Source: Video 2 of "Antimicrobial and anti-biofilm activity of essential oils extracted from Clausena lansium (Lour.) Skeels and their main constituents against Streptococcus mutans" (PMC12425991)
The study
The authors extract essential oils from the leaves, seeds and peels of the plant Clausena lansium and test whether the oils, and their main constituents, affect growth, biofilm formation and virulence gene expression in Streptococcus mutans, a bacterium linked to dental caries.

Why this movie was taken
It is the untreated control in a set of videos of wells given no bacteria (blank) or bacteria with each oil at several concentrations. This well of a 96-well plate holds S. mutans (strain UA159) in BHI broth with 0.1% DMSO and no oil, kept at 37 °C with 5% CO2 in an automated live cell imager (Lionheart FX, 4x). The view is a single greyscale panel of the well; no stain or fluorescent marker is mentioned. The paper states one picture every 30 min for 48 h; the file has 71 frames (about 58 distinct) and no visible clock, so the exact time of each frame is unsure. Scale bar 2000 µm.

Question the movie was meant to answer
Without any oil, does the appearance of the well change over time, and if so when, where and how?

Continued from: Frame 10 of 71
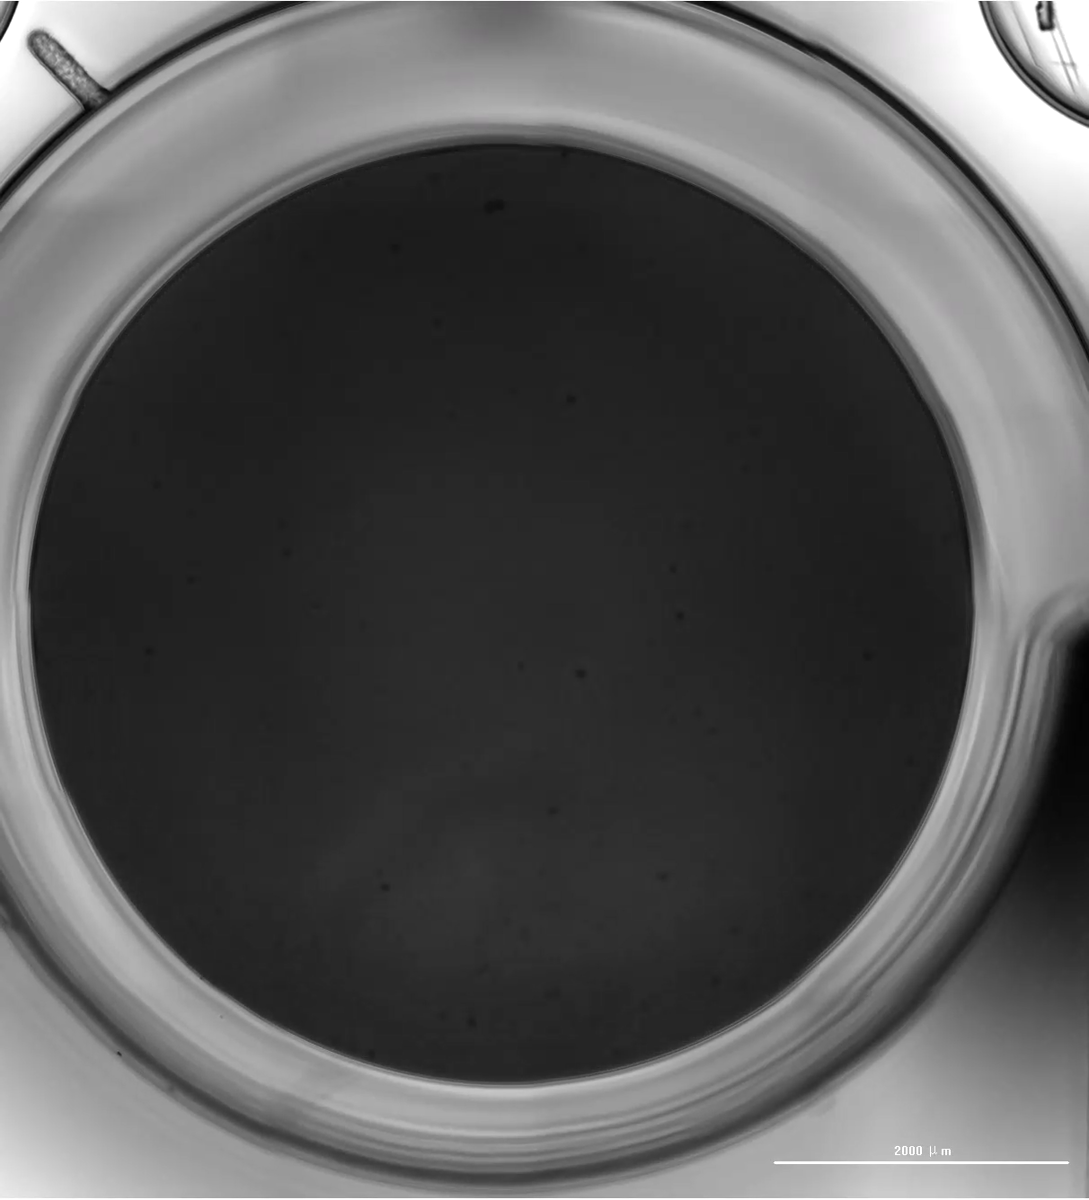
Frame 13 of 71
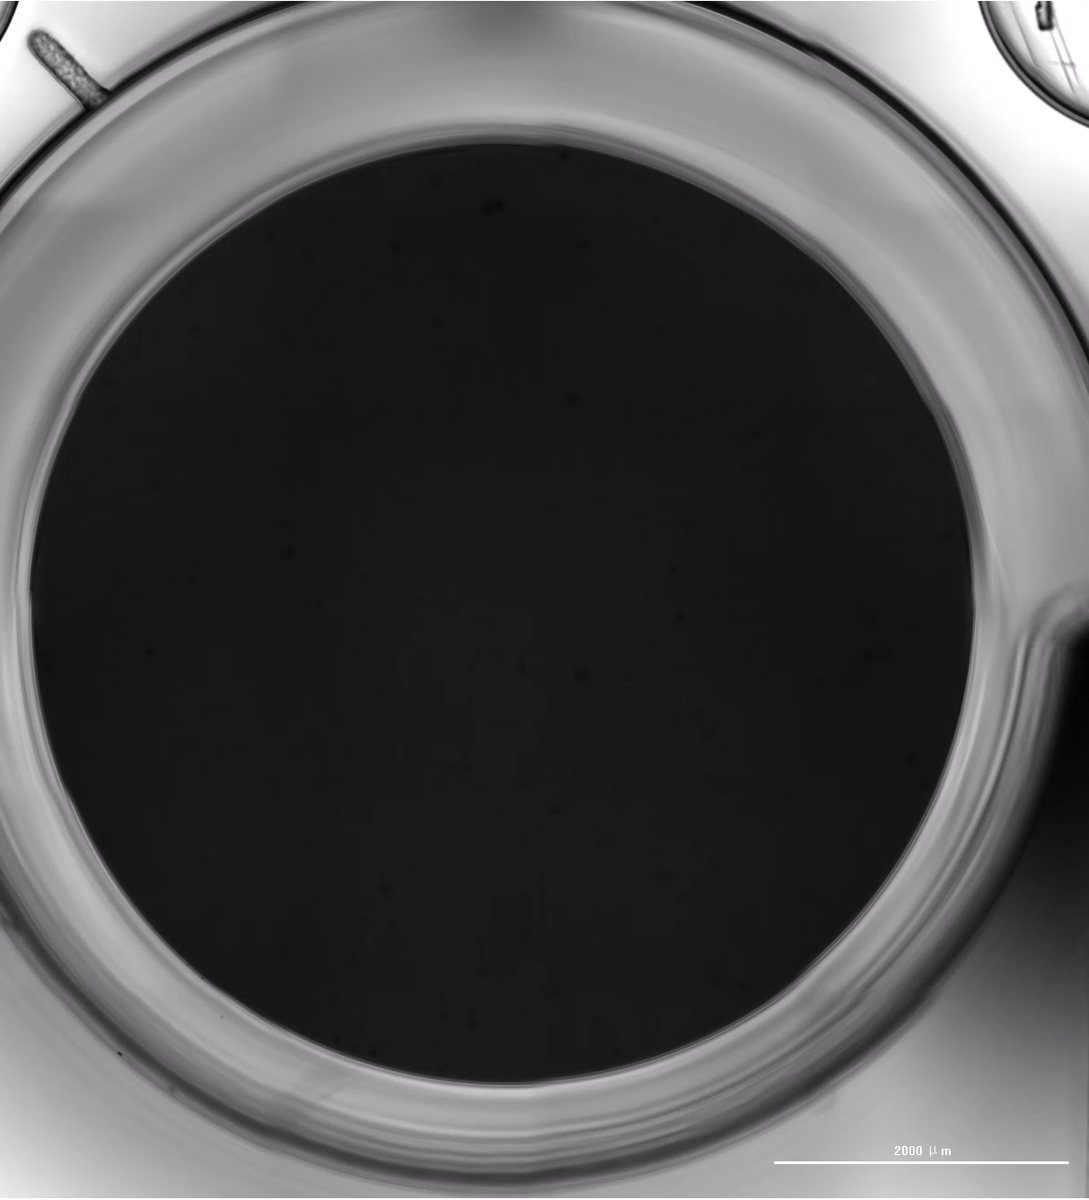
*S. mutans* is probably still adding biomass, but more slowly. The well darkens in every frame while the plastic outside stays the same, and the last faint band has blended into the rest, as expected if chains now scatter light throughout the broth. Unlike the earlier loss of two-fifths in a single frame, each step now removes about a sixth of the remaining light. If division were still exponential and turbidity followed cell number, these fractional losses should grow. Sugar depletion and lactic acid may therefore be slowing growth toward stationary phase, but scattered light reaching the lens can also flatten the response at high density, so this movie cannot date that transition.

The floor spots keep their places and widen to about 85 µm, nearly twice their size when the broth first clouded, with softer edges. A focus shift alone would spread their shade without adding to it, whereas they block more light in total, so they have probably grown as microcolonies or gathered settling chains around them. They do not join, and no continuous biofilm can be made out, though a thin, even layer could be part of the darkness.

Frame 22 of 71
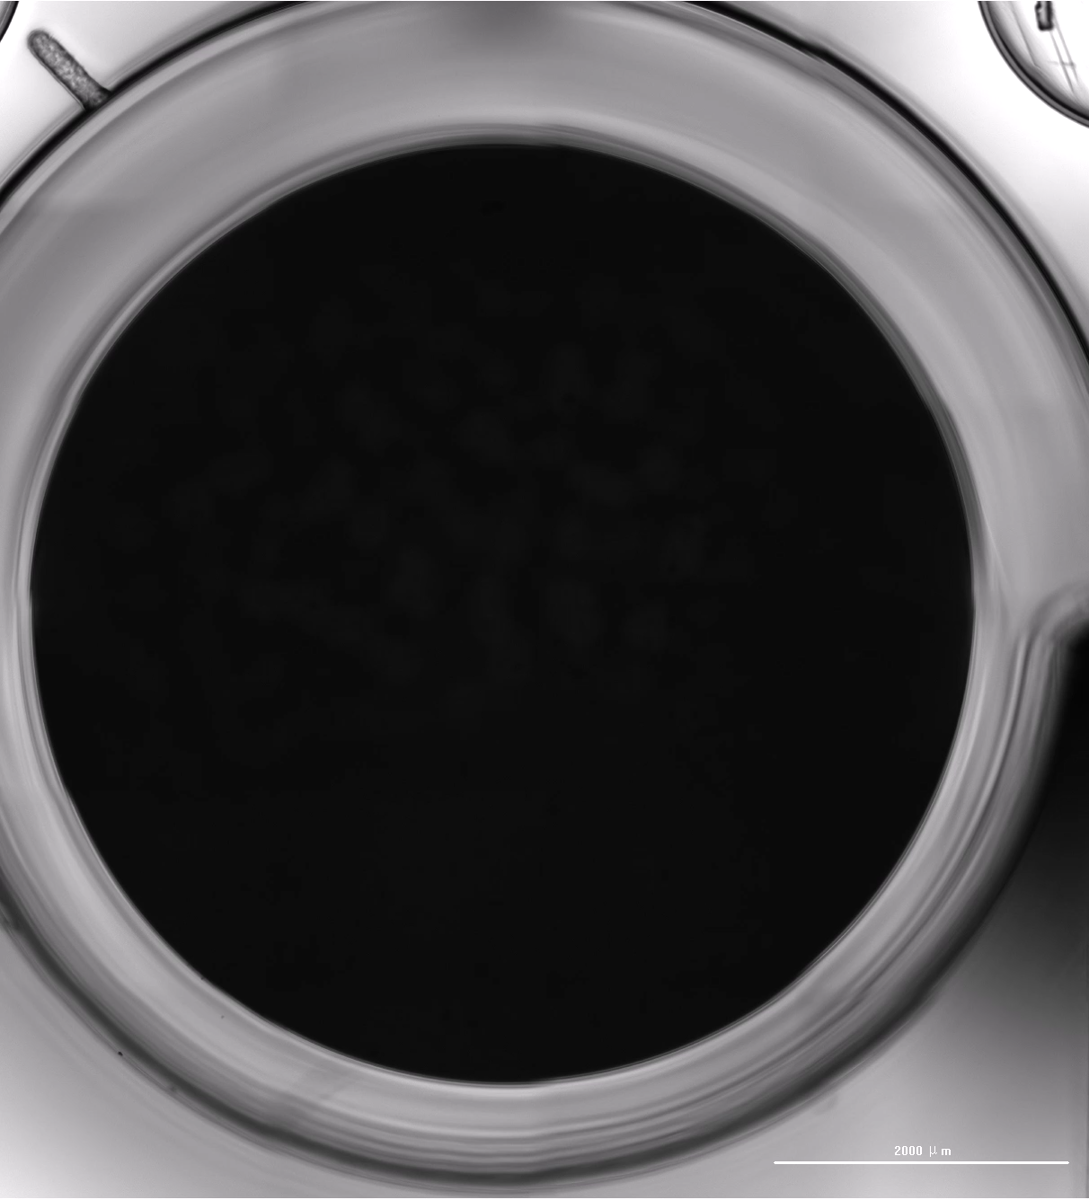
*S. mutans* chains are probably settling from the dense broth into an uneven layer, while any further growth adds little light loss per frame. The well loses roughly half its remaining light, but over nine frames, and almost none of that in the last few, which fits the slowdown noted earlier. Near black, however, the image is a poor guide to cell number.

The new feature is a mottle of soft, pale patches, a few hundred micrometres wide, in the centre and one half of the well. It appears faintly two or three frames into the interval, then gains contrast, with many patches keeping their places. That persistence separates it from the earlier network, which vanished in one frame. Pale areas may be where the deposit is thinner. Adhesion could turn such a deposit into biofilm, but the blurred edges do not show attachment. Lid droplets could cast steady patches too, although the blank well shows none.

The floor spots become hard to see in the low light, but many can still be traced in their old places, so they have not been washed or carried away.

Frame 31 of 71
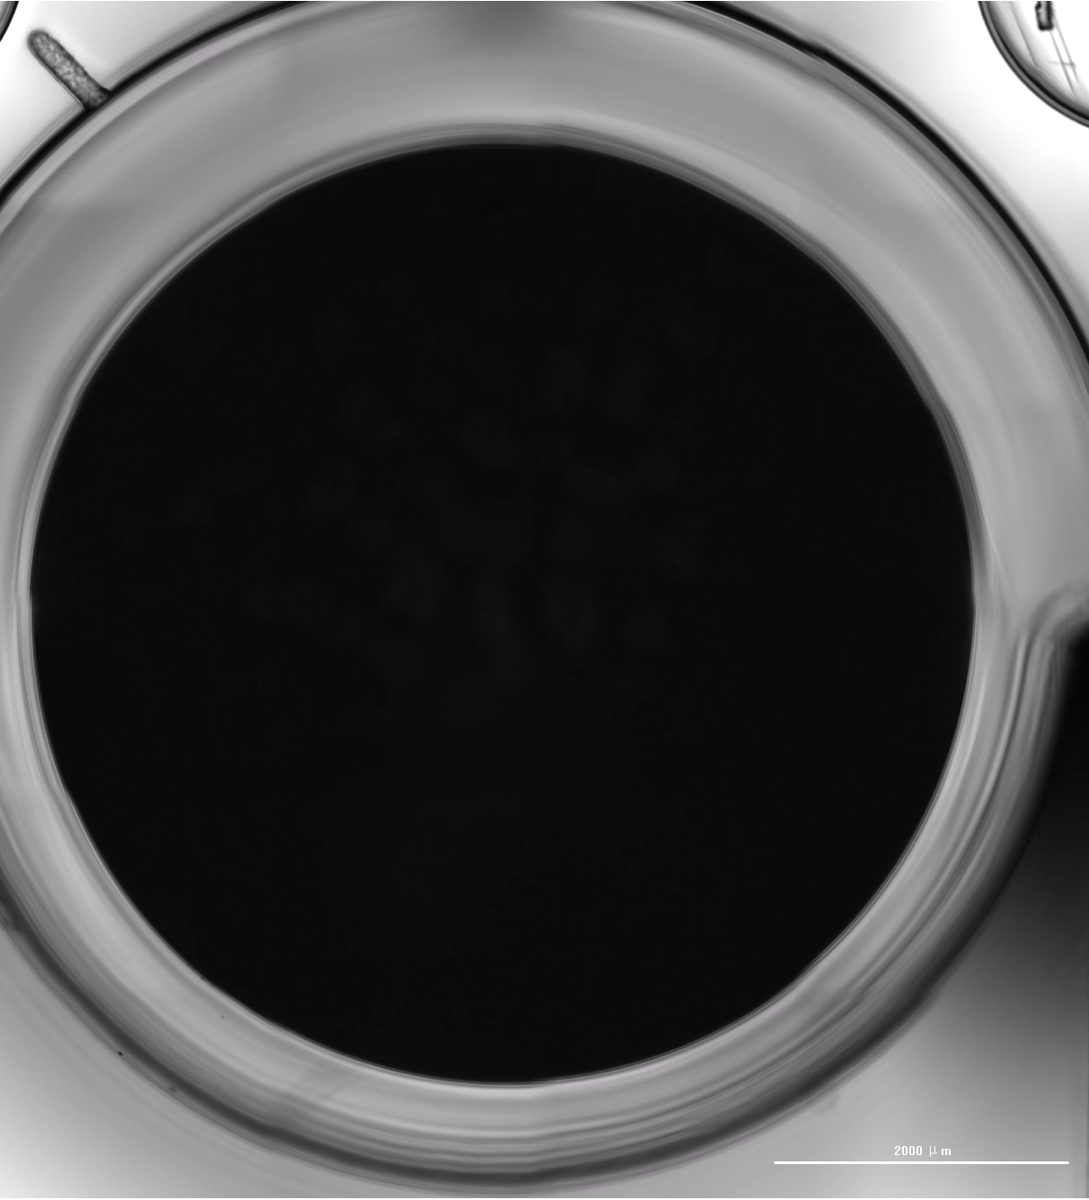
*S. mutans* has probably reached or is close to stationary phase, with its cells now settling and rearranging more than multiplying. The well stays almost black and its overall brightness barely changes over nine frames. So little light remains that slow growth could go unseen, and this plateau cannot prove that division has stopped.

The larger pale patches near the centre keep their places throughout, while many smaller ones toward the sides gradually fade. Such lasting positions argue against freely circulating chains and fit a settled deposit with thin places. Continued settling, or some growth within the layer, could be filling the smaller gaps. A few remaining patches now look ring-like, with darker middles, perhaps because cells are collecting inside them, though this is near the limit of contrast.

Stable droplets on the lid could also hold position, although the blank well shows no such pattern, and lasting position alone does not establish attachment. Mature biofilm remains possible but undemonstrated; washing or staining would be needed to test it.

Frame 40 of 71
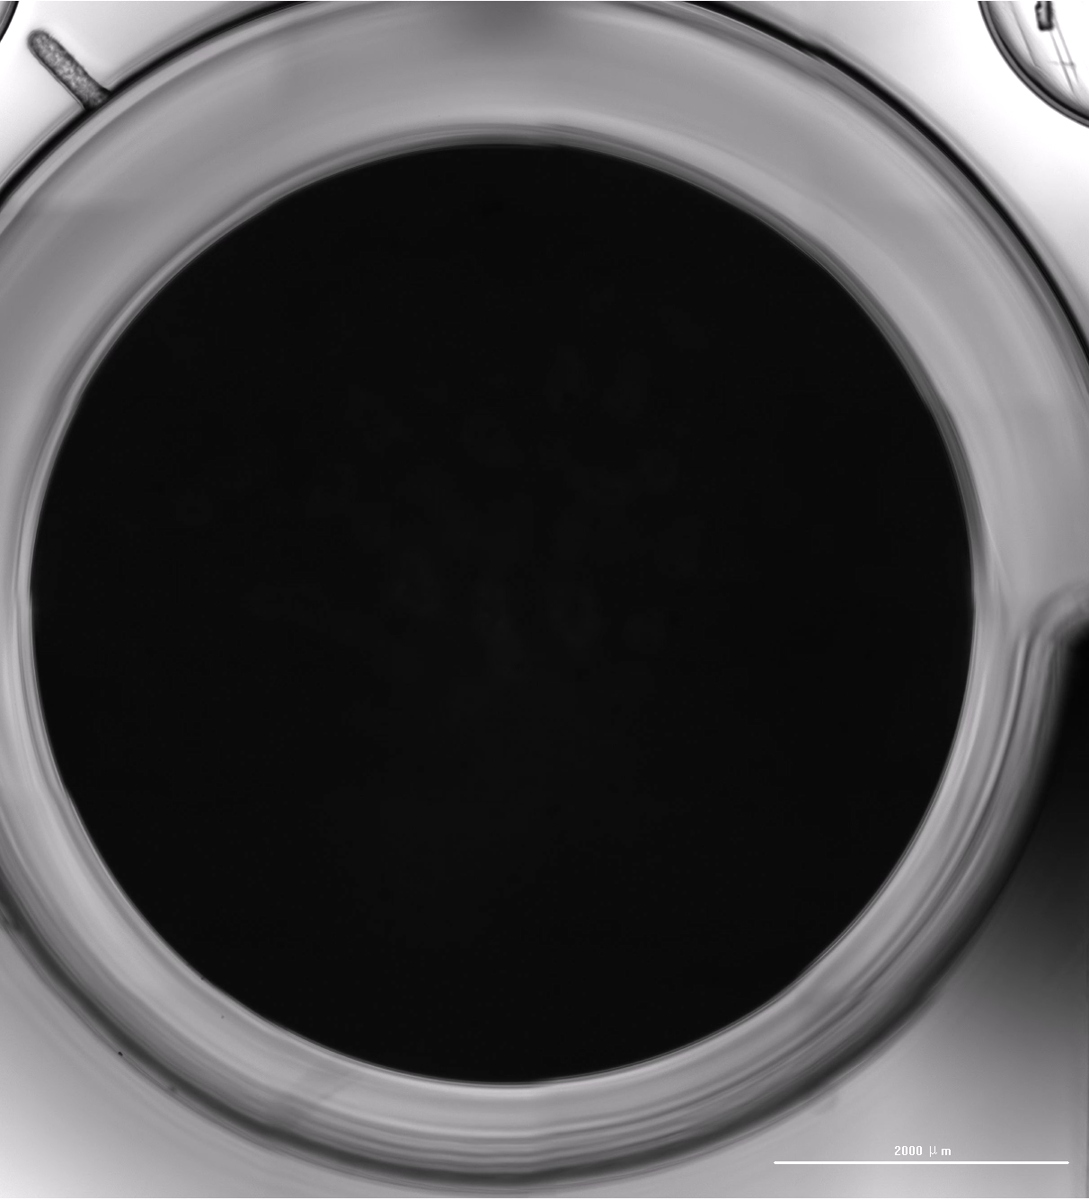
The *S. mutans* population is probably in stationary phase, with little net change in the well. The interior stays almost black, and the remaining central pale patches keep their places while losing a little more contrast. No patch drifts, splits or spreads, so whatever forms this pattern is stable over hours.

Several patches now show a faint rim around a darker middle, which modestly supports the ring-like look noted earlier. If they are thin places in a settled deposit, cells may be collecting in them or the layer may be compacting as it ages. At this light level the movie cannot separate these, nor show whether cells are still dividing, dying or bound in a matrix. The deposit shows no visible detachment or clearing.

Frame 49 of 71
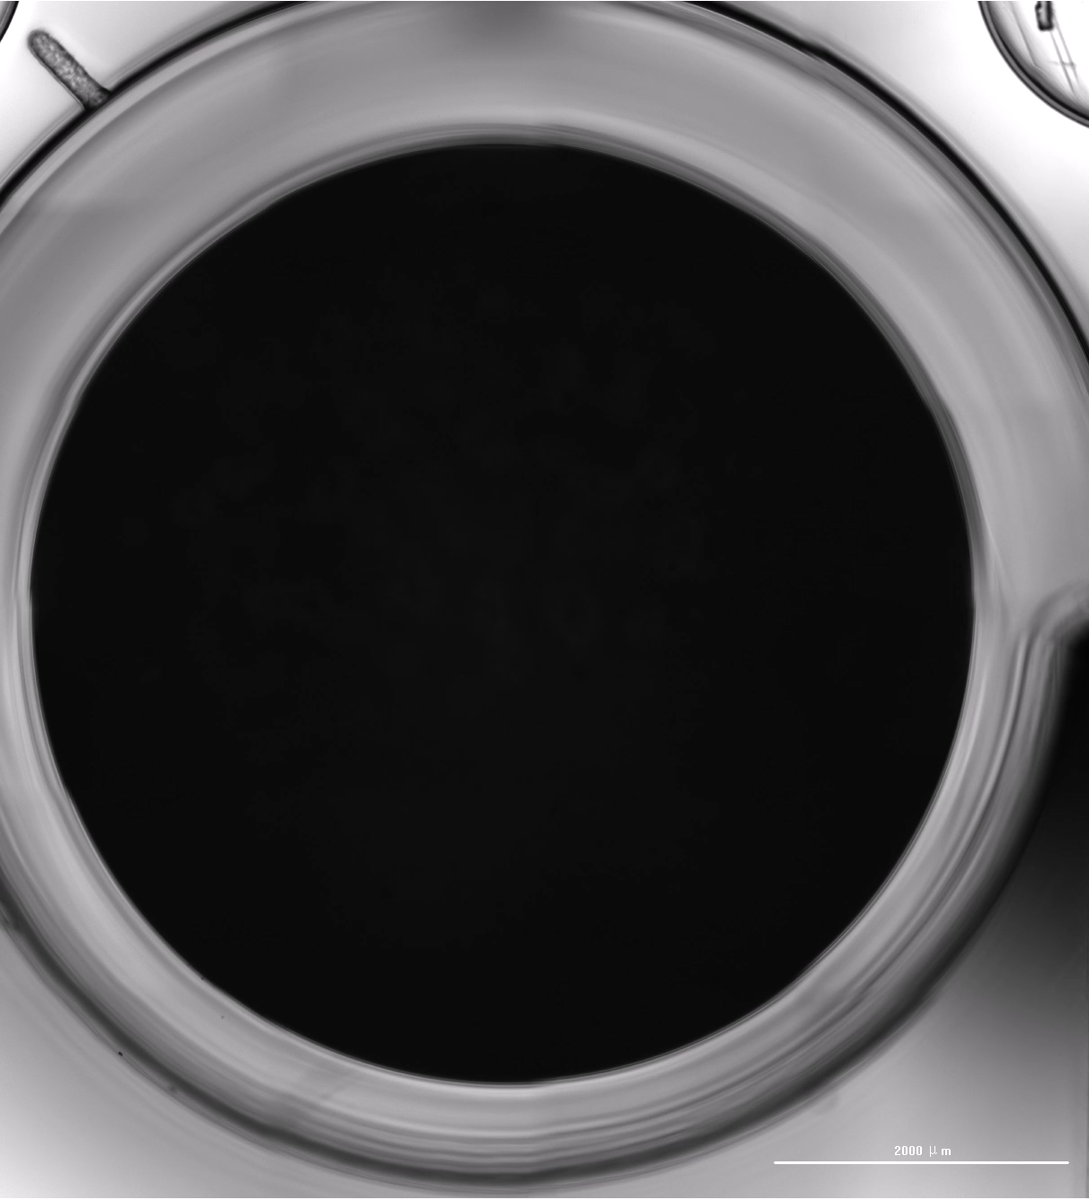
*S. mutans* still looks to be in stationary phase, with slow rearrangement rather than visible net growth. The well stays almost black, but its centre lightens by up to about a tenth before levelling off, the first sustained reversal of the darkening. Clearing of the upper broth as chains sink would let a little more light through, as could some cell lysis. The ring-like patches near the centre lose contrast against this glow without drifting. The ring closest to the middle can still be traced in the same place, while several neighbours have blended into a weak mottle that now reaches a little further toward one side of the well.

If these patches mark thin places in a settled deposit, the layer is probably evening out as cells fill or compact around them. The changes lie close to the image's grey-level limit, so both the glow and the wider mottle are tentative. No sheet lifts off, so the deposit shows no sign of detachment.

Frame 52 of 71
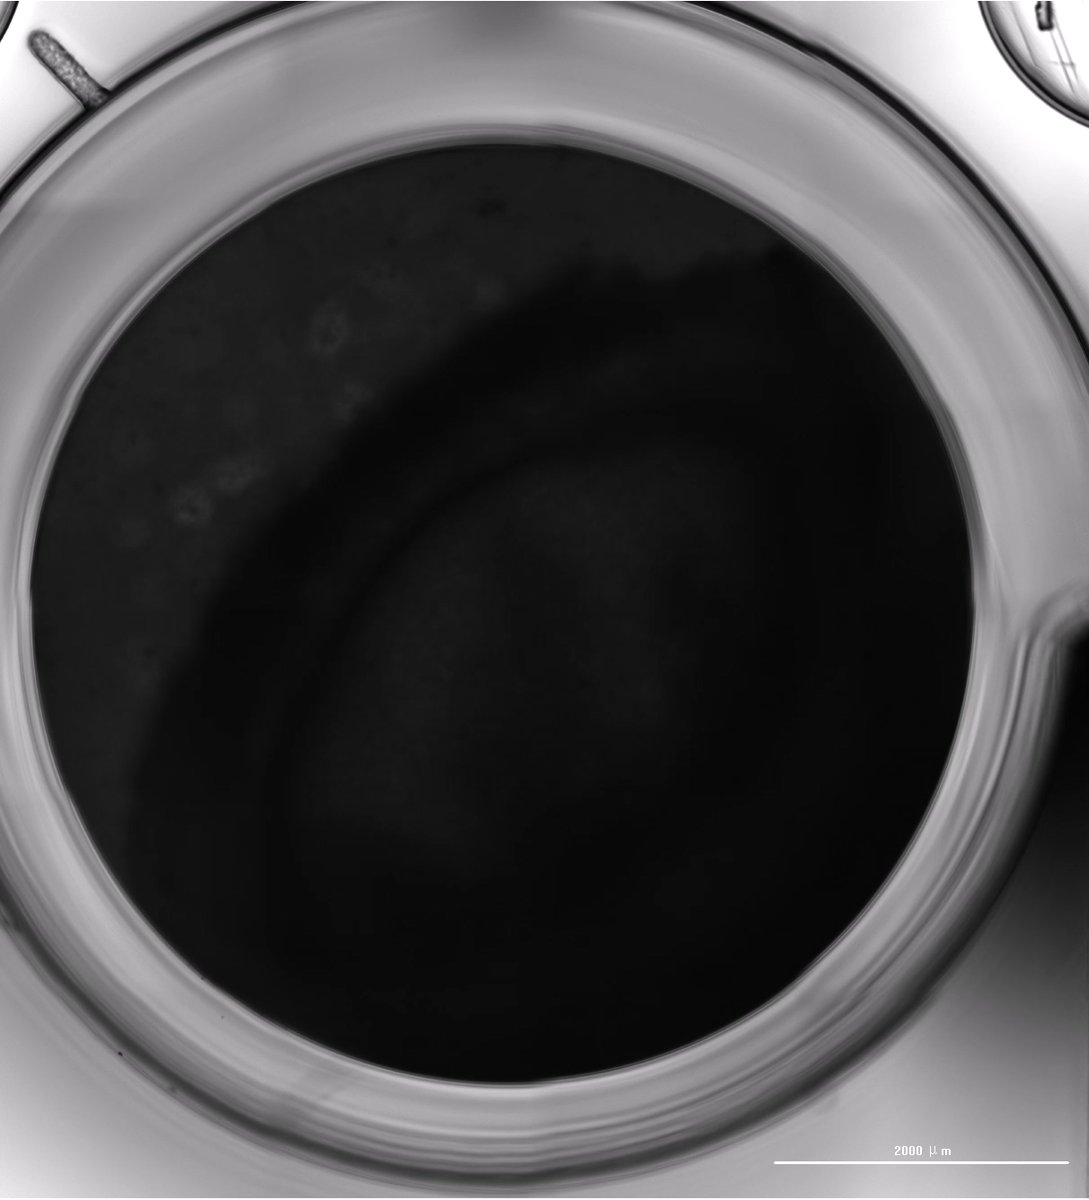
*S. mutans* cells had probably bound into a cohesive layer, and part of it has now come loose. Within one frame, about a third of the well lightens roughly threefold while the plastic outside stays the same, and a dark mass with a ragged, torn-looking edge covers the rest. The far side of the well darkens by about a fifth in the same frame, as expected if the layer slid across and piled up there. Division or death could hardly act so abruptly or draw such a border. Entangled chains, perhaps held by matrix, could move as a sheet; a jolt, convection or trapped gas might trigger it, but none is visible.

The edge barely moves over the next frame, then shifts about 0.7 mm back across the exposed side and blurs, hiding several ring-like patches, perhaps because the sheet is lifting or spreading. The uncovered rings lie exactly where pale patches showed through the dark layer for hours before, and they stay put as the sheet moves. They therefore belong to something left behind, most likely a thinner, patterned residue near the floor, where the old floor spots also reappear. The exposed area remains dim, as cells staying there would make it.

My reading of a stable deposit no longer holds: the layer seems to have parted above a residue rather than peeling cleanly from the plastic.

